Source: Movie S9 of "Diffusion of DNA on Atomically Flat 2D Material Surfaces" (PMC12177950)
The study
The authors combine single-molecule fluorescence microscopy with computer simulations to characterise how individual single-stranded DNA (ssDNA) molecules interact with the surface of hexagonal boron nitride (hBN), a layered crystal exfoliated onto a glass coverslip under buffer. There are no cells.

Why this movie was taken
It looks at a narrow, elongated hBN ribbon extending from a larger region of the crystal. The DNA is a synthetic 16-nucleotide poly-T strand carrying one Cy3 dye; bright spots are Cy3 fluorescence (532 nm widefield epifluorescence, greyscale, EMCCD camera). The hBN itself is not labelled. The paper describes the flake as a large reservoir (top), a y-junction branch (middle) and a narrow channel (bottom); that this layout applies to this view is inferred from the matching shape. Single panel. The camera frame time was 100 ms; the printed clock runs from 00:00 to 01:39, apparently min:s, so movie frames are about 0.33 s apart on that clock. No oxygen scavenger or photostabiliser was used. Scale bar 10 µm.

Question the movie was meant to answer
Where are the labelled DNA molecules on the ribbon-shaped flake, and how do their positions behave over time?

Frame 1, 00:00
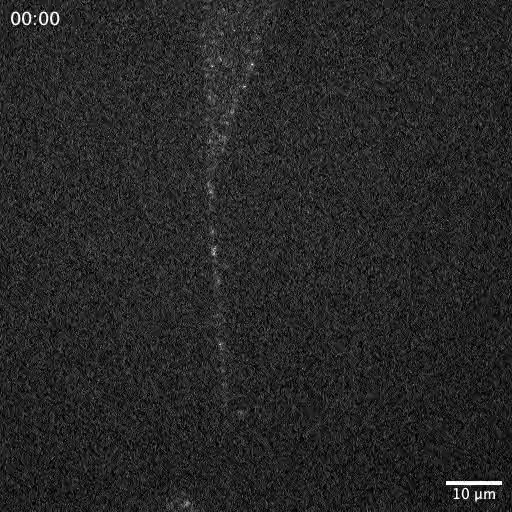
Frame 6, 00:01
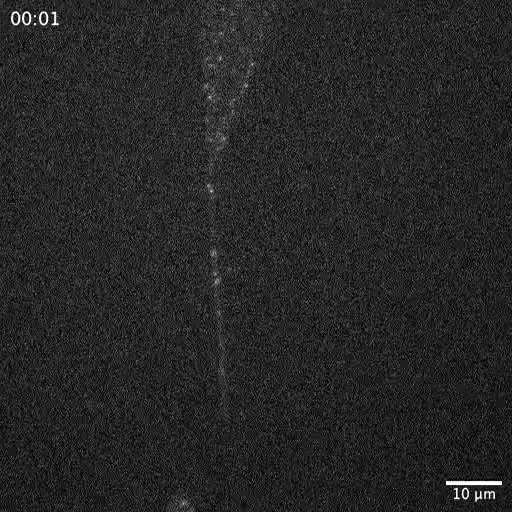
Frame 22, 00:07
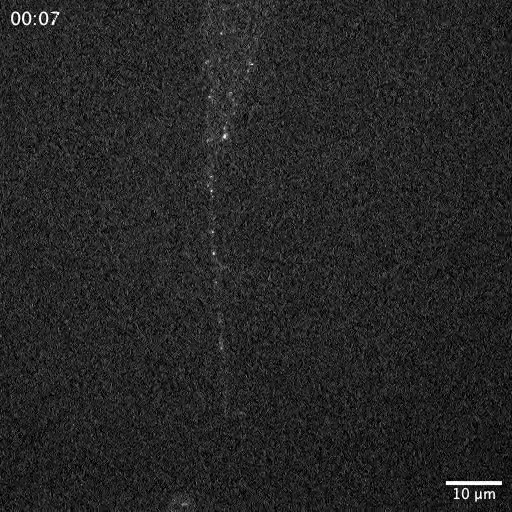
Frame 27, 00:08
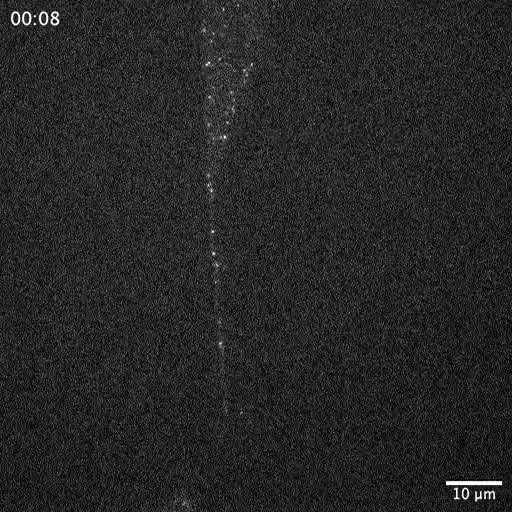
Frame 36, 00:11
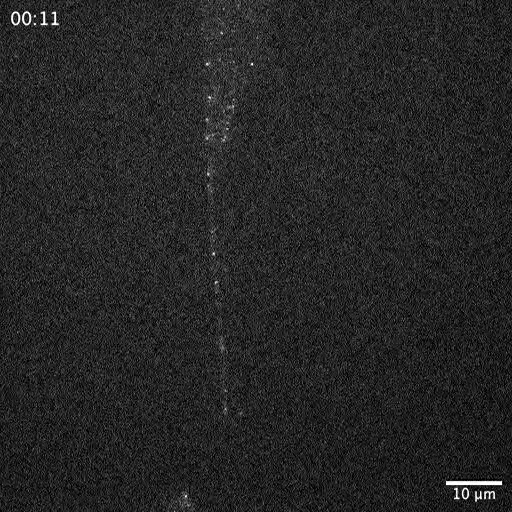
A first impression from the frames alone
The 'glass' spots near the tip recur at two fixed places and line up with the side arm, suggesting an undetected second ribbon, step or sliver. Seen: the off-flake spot beyond the tip at 00:46 lies, within a pixel or so, where the bright off-flake spot lies at 01:25-01:28. A fainter spot about 3 µm beside the tip recurs at one place in many frames (about 00:00, 00:08, 00:11, 00:37, 00:45, 01:00, 01:17). The notes treat these as separate, random glass-binding events. Side-arm spots at about 00:20 and 01:37 lie about 2 µm to the same side of the channel, so a line from the side arm to both tip sites would run almost parallel to the channel. Inference: the side arm may continue as a very thin ribbon, or as isolated hBN debris, that holds DNA only at a few traps. Reuse of the same places argues against random glass adsorption. It would also change how specific the DNA's preference for hBN appears.

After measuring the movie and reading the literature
Fixed glowing specks beside the DNA ribbon
Three fixed specks glow on the glass beside the tip of a DNA-carrying crystal ribbon, but only one of them clearly flared twice, and no line of signal joins them into a hidden second ribbon.

The question was whether specks on the glass beside the ribbon tip reveal a second, unseen strip of crystal that carries DNA. No AFM, bright-field or pre-DNA image of this field exists in the files, so the material of the specks is untested.

The specks are real and fixed, but only 1 of the 2 claimed recurrences holds. The speck 2.8 um beside the tip (T1) is above background in 10 of 10 time blocks, fading from amplitude 70 to 25. Its scatter matches that of a steady dim spot, so its apparent returns are mostly crossings of the visibility limit. The outer speck (T2) flared twice, at 00:46 and about 01:24-01:28, at points agreeing to about 0.2 pixel, with a faint spot 0.8 pixel away in all three remaining segments. Dim-versus-bright controls shift by at most 0.24 pixel. A third site was lit once. Two flares could be two DNA visits, one blinking DNA, or a flickering contaminant; this was not tested.

The second-ribbon idea fails down to about 3% of channel brightness. The strip from side arm to T1 sums to the level of neighbouring glass, and an artificial line at 5% shifted it clearly. It holds no 6-SD detections away from the sites; the channel holds 460. The side arm points 55 degrees from vertical, and the line through the specks misses its tip by about 7 pixels.

Isolated specks are the best reading. Five of 18 off-flake sites sit in one small box at the tip, but the box was chosen afterwards and movie S1 is patchy too, so this is weak. Without DNA, 3 of 4 tested specks in S10 glowed steadily, so a steady glow need not be DNA. With DNA, an off-flake chain in S13 lit along its length, while with Cy3 alone three points on it were near background, so off-flake objects can hold DNA.

Against my reading: the three specks are straighter than chance at the 3-8% level, and T1 and T3 correlate weakly with points on the channel (r=0.20, p=0.02 and 0.045). An optical ghost would copy the channel, and no such copy is seen, but the correlation stays unexplained.

The paper plots T1 and T2 in Fig. 5a and the passages read do not discuss them. Adhesion to glass and contaminant emission are known problems. What is left is the time course of two specks in one movie, so interest is low.

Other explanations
1. Continuous hidden ribbon or step (about 4%). For: same side, roughly in line. Against: empty strip with a working injection test; site line misses the arm tip by about 7 px. A sliver that almost never holds DNA remains possible.

2. Random DNA adsorption on bare glass (about 14%). For: 1 of 3 sites (T3) is a single episode, like G466. Against: T1 and dim T2 are lit throughout and T2 reused one point. The clustering argument is weak because S1's sites are patchy too.

3. Intrinsic or contaminant glow without DNA (about 35%, inside the favoured reading). For: 3 of 4 tested S10 specks glow steadily without DNA. Against: T2's flares are about ten times its dim level, though a blinking contaminant could do that.

4. Isolated hBN chips holding DNA (about 35%, inside the favoured reading; about 10% of it cannot be assigned). For: the S13 chain. Against: that chain is extended, not a point, and its material is not identified.

5. Optical ghost of the channel (about 2%). For: the weak correlations of T1 and T3 above. Against: T2 shows none (p=0.96); T1 and T3 explain about 4% of variance; and nothing copies the channel at +16 px (-0.36, other offsets -0.04 to -0.45).

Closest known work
PMC12177950 (source, opened) is nearest: same images. Fig. 5a plots both specks and Fig. S7d off-flake pieces holding ssDNA. Left over: the time course (T1 continuous, T2 flaring twice at one point) and the empty strip.

PMC13195644 (opened, passages): ATTO647N-ssDNA on hBN and unpassivated glass, blinking on both. Same: dye-DNA on these surfaces. Differs: other dye; the passages read do not map reused off-flake points.

PMC9650645 and PMC7089978 (openings only): adsorption to cover glass, and adhesion of labelled DNA to nanostructures. Same general kind.

PMC13527696 (opening only): visible hBN emission is hard to tell from organic contamination; bears on the emitter rival.

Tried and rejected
- T1 as repeated binding: not supported; noise is that of a steady dim spot.
- Drift: none. One identical frame pair, 200 and 201, away from the T2 flares.
- Hidden line from arm tip to T1: strip, controls, injection. The early deficit is background subtraction; the left mirror strip shows it too.
- Ghost of the channel: no copied line, but weak T1 and T3 correlations remain unexplained.
- Approach of a molecule to T2 before its flares: no consistent track, frames 135-143 and 250-257.
- Corrected from my first draft: specks vanishing between S10 and S13 say little. (87,196) bleached within S10 itself; (114,165) is still present in S13 in place; (31,222) is gone. The two movie-registration estimates disagree (about 1 px against 7 px).
- Corrected: densities in S1 and S3 were inflated by flake-edge leakage.
- Searches: no returned title or opening describes reused off-flake DNA sites beside hBN.

